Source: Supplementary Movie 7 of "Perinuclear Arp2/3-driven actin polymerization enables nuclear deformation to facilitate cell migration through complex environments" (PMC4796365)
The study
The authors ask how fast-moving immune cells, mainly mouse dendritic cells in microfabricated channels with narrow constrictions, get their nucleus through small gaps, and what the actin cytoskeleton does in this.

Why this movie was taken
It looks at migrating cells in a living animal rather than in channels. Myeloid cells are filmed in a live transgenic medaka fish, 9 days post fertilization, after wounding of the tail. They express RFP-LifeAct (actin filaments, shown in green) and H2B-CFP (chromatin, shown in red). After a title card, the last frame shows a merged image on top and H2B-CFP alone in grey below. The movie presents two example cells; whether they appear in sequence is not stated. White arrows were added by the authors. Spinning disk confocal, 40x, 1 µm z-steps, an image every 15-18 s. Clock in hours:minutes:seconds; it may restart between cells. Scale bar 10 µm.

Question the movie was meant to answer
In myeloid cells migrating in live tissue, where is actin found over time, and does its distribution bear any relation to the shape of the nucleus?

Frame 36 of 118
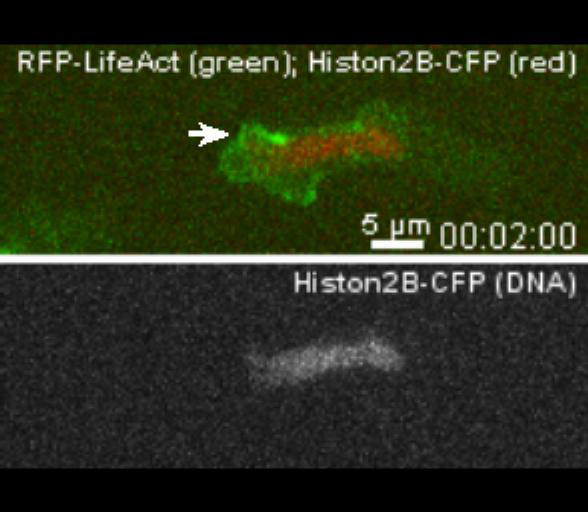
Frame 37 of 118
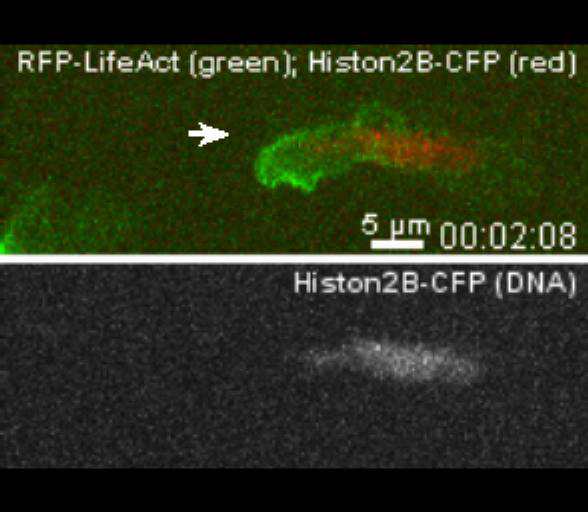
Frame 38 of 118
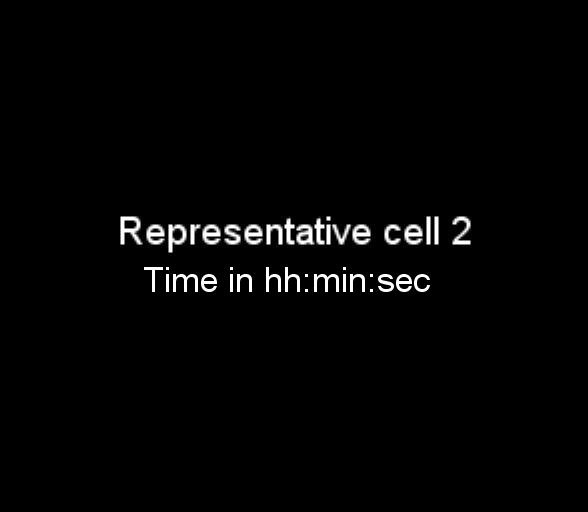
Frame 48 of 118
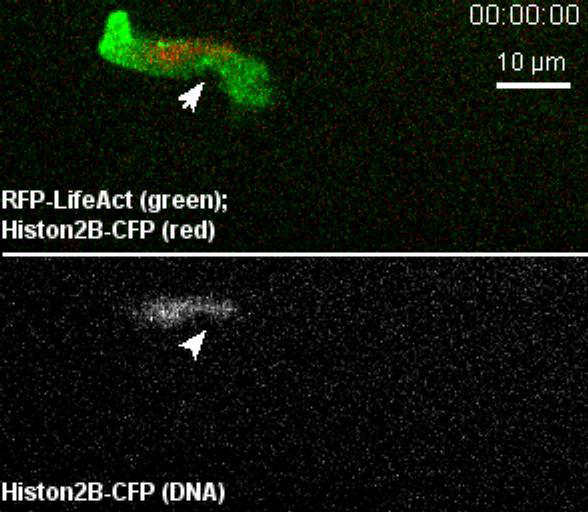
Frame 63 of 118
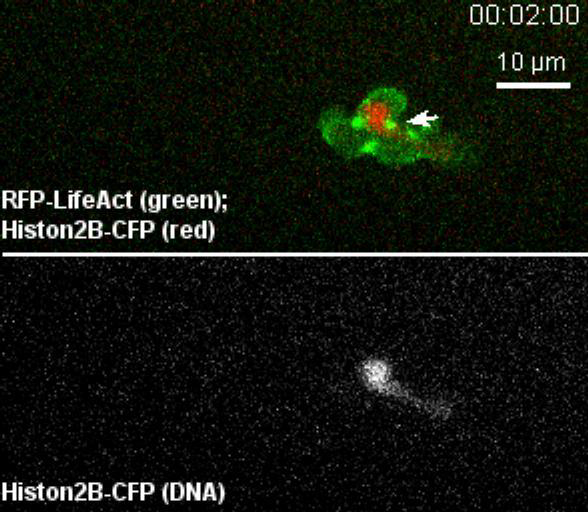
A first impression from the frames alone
Paired actin foci hold position and move apart, rather than closing, as the nucleus goes between them. Frames and earlier measurements: pair spacing grows from about 2.4 to 4 µm in the first cell, 3.3 to 4.7 µm and 3 to 3.5 µm in the second, while each focus moves little in the tissue. In several second-cell passages the pair is in place before chromatin enters. Inference: each pair could be a flattened view of an actin collar around a neck. A collar that widens as the nucleus enters behaves like a yielding or outward-pushing network, not a contracting purse-string. Pushing the surroundings, pressing on the nucleus while yielding, and passive stretching by the nucleus make different force predictions that this movie cannot separate.

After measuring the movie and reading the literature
Actin spots mark tissue gaps the nucleus crosses
In a living fish, immune cells light up actin on two sides of a narrow passage; in four of seven passages measured in two cells the spots move apart as the nucleus goes between them, and when one cell left and came back, spots reappeared at the same places.

What is missing comes first: the tissue is unlabelled, depth is not shown and no actin regulator was perturbed. Who pushes on what is therefore inference.

Immune cells crawling through fish tissue show bright actin spots in pairs, with the nucleus going between them. I asked whether pairs close like a drawstring or open. In 4 of 7 passages, in two cells, spacing clearly rises: 3.2 to 4.4 µm in the first cell; 2.9 to 4.5 at gate A, 3.7 to 4.4 at P and 3.0 to 4.3 at Q in the second. One further passage (B) is near noise, one (Q2) rises and falls back, and the second passage through gate A is flat. None narrows steadily. Pairs with little or no nucleus between them show no such trend. At gate A the pair is lit before chromatin crosses.

What are the spots? In the second cell they look tied to the tissue more than to the cell. After it moves off, one side of gate A is cell-free for about seven frames and the other nearly so. On return, spots relight in the same pattern: six of eight sites match after one common shift of about 0.7 µm, a match that rotated patterns never reached in 3000 trials and random points rarely did (P=0.004). One spot shared by two neighbouring gaps shifts about 0.9 µm when the nucleus changes sides, away from it each time. This is one cell and one return. An edge position for the spots holds at two of five gaps tested.

I infer that spots form where the cell bends round fixed obstacles and that the gap is spread in passing. Nuclear wedging and an outward actin push remain about equally likely. A contracting ring is disfavoured.

In the rigid channel movie the two actin lines keep constant spacing, as walls require; the ear movie shows no pair. Neither repeats the finding.

The source paper reports actin beside deformed nuclei in medaka and a model of inward compression of the nucleus, but no spacing, position or reuse. The nearest work, zebrafish neutrophils dilating paths between epithelial cells, covers the general idea; stationary WASP puncta at obstacles are known in vitro. New is the paired spacing and the relighting in place.

The least ordinary lead is that gate A is still wide on return (4.7 against 2.9-3.5 µm before first entry). Against it, Q and Q2 fall back after passage, and it rests on one gate. The time scale is uncertain about twofold. Labelled tissue and more return visits would test it.

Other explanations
1. Passive spreading by the nucleus, actin a marker (about 35%). For: A_L displacement away from the nucleus; most gate A widening coincides with chromatin crossing. Against: 0.56 of 1.6 µm precedes it, although in that step A_L moves and A_R hardly does, which relief from the neighbouring gap explains.

2. Active outward push by actin (about 30%). For: foci precede chromatin; published central actin dilates paths. Against: lit pairs Q2, B and gate A second passage do not widen steadily; untested here.

3. Cell-owned yielding collar, the first reader's idea (about 10%). Against: shared focus and relighting in place, 1 cell. A ring in depth is untested.

4. Contracting purse-string (about 5%). Against: 0 of 7 passages narrow steadily; in channels the paper argues against an acto-myosin ring. Late falls at Q and Q2 are compatible with recoil or with loss of a focus.

5. Drift, localisation error or foci at different depths (about 15%). Against: controls show no such trend. A drift of about 5 px between visits is real; depth is not excluded.

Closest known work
PMC12889812 (passages read; preprint) is nearest: zebrafish neutrophils between epithelial cells; WASP/Cdc42 central actin dilates the path; front actin foci co-localise with E-cadherin clusters that relax slowly. Same: in vivo actin at tissue contacts, widening. Left as new: paired foci spacing through a passage and relighting of the same sites by one cell.

PMC12307229 (passages read): dendritic-cell central actin dilates a path, the nucleus sustains it, then the substrate relaxes. Differs: in vitro; relaxes.

PMC8719638 (passages read): WASP puncta stationary relative to substrate, enriched at inward deformations and collagen fibres. Differs: in vitro, no nuclear gap.

PMC12140350 (passage read): pioneer cells deform an elastic interface that relaxes, though followers keep it open.

PMC10407253 (abstract only): endothelial exit hotspots help later neutrophils.

PMC4796365: source paper.

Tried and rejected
Overlay of merged and grey panels failed for cell 1 (correlation 0.36 at the search edge), so red was used. Nuclear width on the pair line nearly equals the spacing, so which changes first cannot be read from it. The edge test failed in 3 of 5 gaps. Control (404,183)-(422,213) lost its focus after frame 86 and was dropped. Movie 6 tracking jumped between structures. No open copy found of the dendritic-cell actin-patch study cited in PMC8719638. My earlier wording that foci go dark altogether was narrowed: A_R is cell-free, A_L keeps faint signal.

